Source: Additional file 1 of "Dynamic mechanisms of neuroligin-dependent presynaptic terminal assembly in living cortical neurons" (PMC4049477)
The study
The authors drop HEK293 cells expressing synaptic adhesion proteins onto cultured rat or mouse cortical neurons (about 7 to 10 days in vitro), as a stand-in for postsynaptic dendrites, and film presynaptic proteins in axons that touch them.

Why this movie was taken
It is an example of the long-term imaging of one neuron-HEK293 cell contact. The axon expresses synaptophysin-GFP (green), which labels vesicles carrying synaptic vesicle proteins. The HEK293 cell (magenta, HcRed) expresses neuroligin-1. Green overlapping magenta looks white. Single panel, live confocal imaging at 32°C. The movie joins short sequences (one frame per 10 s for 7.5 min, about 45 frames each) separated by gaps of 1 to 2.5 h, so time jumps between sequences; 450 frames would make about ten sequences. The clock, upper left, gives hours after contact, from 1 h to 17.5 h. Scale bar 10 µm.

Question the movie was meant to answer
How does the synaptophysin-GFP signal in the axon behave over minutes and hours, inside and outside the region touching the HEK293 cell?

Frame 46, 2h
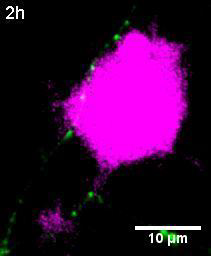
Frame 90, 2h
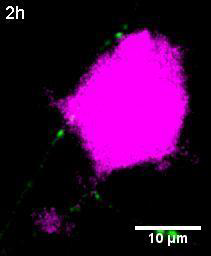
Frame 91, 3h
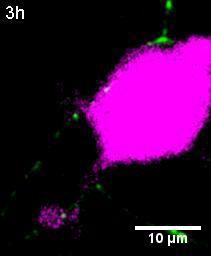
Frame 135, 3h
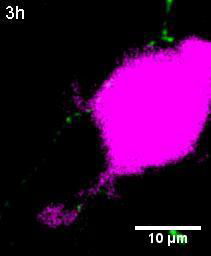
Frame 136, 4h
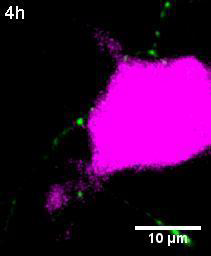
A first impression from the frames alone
The apparent off-cell cluster may be the best candidate for slow accumulation at a contact. Seen: HEK293 outgrowths end at or near this neurite in most sequences, first as a faint strand (2-5 h), then a thin sheet (7.5-10 h), a knob (12.5-15 h) and a thick tail (17.5 h). Synaptophysin-GFP here is a few small dim puncta at 2-5 h, larger spots at 7.5 h, a bright pair at 10 h, one large round cluster at 15 h and a bright elongated one at 17.5 h. Inference: the notes used this neurite as an off-cell comparison, but it may be a second contact made through thin processes, with a clearer hour-scale increase than the main axon. If so, similar brightening here is not evidence against a contact effect. Caveats: identity across gaps is uncertain, cargo was present before some overlaps, the 10 h to 12.5 h change is a decrease in apparent size, and focus or display saturation could contribute.

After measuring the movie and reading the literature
Vesicle-protein cluster grows where thin cell outgrowth touches
In one neurite in one movie, the spot beside a thin outgrowth of the neuroligin-bearing cell held about 6.5 times more synaptic vesicle marker at 10-17.5 hours than at 2-5 hours, but contact as the cause was not tested.

The first reader suspected that a neurite below the HEK293 cell, used as an off-cell comparison, is really a second contact that slowly gains vesicle protein. The cause cannot be tested here: there is no movie of cells without neuroligin, no membrane label and no raw stack, and this is one site.

The growth is seen. Maximum projections show an inverted-V neurite with its bend at or near a HEK293 outgrowth from 2 to 15 h. Synaptophysin-GFP at the bend averaged 131 units per px at 2-5 h, 387 at 7.5 h and 856 at 10-17.5 h, 6.5-fold. It steps up between 5 and 10 h and then fluctuates; neither the early nor the late group has a trend of its own. Identity at 17.5 h is uncertain, but dropping it changes little.

Part of the rise is not local. The neurite's arms brighten 2.6-fold on average, and the main axon's lower off-cell stretch 6.6-fold. Relative to the arms, the bend gains about 2.8-fold, and that ratio is not raised at 7.5 or 10 h, when most of the absolute gain appears. The bend gained more than the two main-axon clusters followed (2.8- and 1.4-fold) but no more than the off-cell stretch, so 'clearer than the main axon' is only partly borne out.

Contact is also only partly supported. With green pixels excluded, HcRed was nearer the bend than control points on the arms in 7 of 9 sequences, but not at 3 h or at 7.5 h, when growth begins; at 2, 4 and 5 h it was near without growth. Cluster and outgrowth move together in 2 of 4 late sequences, 12.5 and 15 h (detrended r 0.73 and 0.81), suggesting attachment then. A bright bouton on the same neurite with no evident HcRed shows that clusters need not involve this cell. In S2, dendritic clusters do not grow, but that is a different situation.

The best reading (about 60%, inferred) is an ordinary neuroligin-type contact through a thin outgrowth. The paper reports this rise, plateau and fluctuation for its contacts, and none with HcRed-only cells (Fig. 1B-E), but does not describe this neurite in the text and eight figures examined. Neuroligin-1 filopodia recruiting synaptophysin have been filmed before (PMC3049770). What remains is a caution: this neurite is not a safe off-contact control.

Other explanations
1. Contact-independent growth at an intrinsic axonal site that the process happens to lie near (about 25%). For: puncta at the bend from 2 h; no excess proximity at 7.5 h; a bright bouton on the same neurite away from HcRed at 2-5 h. Against: the late bend follows the outgrowth at 12.5 and 15 h; the paper's HcRed-only cells show no enrichment (Fig. 1C, n = 5 contacts).
2. Axon-wide brightening, expression or display (about 10% as main cause, probably a contributor). For: arms 2.6-fold, lower main stretch 6.6-fold, field 99.5th percentile 52 (2 h) to 144 (17.5 h), though 90 at 1 h. Against: bend/arm ratio still rises and the stretch above the cell does not.
3. Focus or folding of the neurite by the process (about 5%). For: bent neurite, two-dimensional data. Against: arms beside the bend stay visible; Perfect Focus used. How much a fold could add was not measured.
4. Different puncta across gaps, chiefly 15 to 17.5 h: the cluster moves about 30 px right while main-axon clusters shift mainly 16-24 px down. Possible; dropping 17.5 h leaves rho 0.81.
5. Red/green crosstalk: unlikely; channels were acquired sequentially and at 15 h the green cluster lies beside the red knob.

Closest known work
PMC3049770 (opened) is nearest outside the source: Fig. 2C-D shows a synaptophysin-DsRed cluster brightening at a dendritic filopodium, and neuroligin-1 raises recruitment within 1 h (11.5% against 6.6% of contacts). Same: thin process, local synaptophysin gain. Differs: dendrite rather than HEK293 cell, 1 h rather than 17.5 h.
PMC4049477 (opened; source): same preparation, same rise, plateau and fluctuation at contacts; does not single out this neurite or thin processes.
PMC3103415 (not opened; search abstract): trafficking of vesicle and active-zone cargo before synapse formation; background.
PMC5869020 (not opened; search abstract): neurexin/neuroligin and presynaptic protein accumulations in Drosophila arbors; more distant.
Left as new: one unreported example at a HEK293 outgrowth in this movie.

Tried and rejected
Straight-line ROIs missed the curved axon and were replaced by minimum-cost traces. The first proximity test let white pixels count as red; it was replaced by one with green pixels excluded and control points on the arms, which removed the 7.5 h contact. Touching frames did not carry more GFP than non-touching ones at 2, 7.5, 10 or 15 h; they carried slightly more at 4 and 5 h. Gradual accumulation within late sequences was not found. Frame-to-frame step co-motion was mostly weak, except 12.5 h x (r 0.71). The right bouton lies under the scale text and is not detected in every sequence, so it was not used quantitatively. Searches on axon pulling and tension gave no closer case.

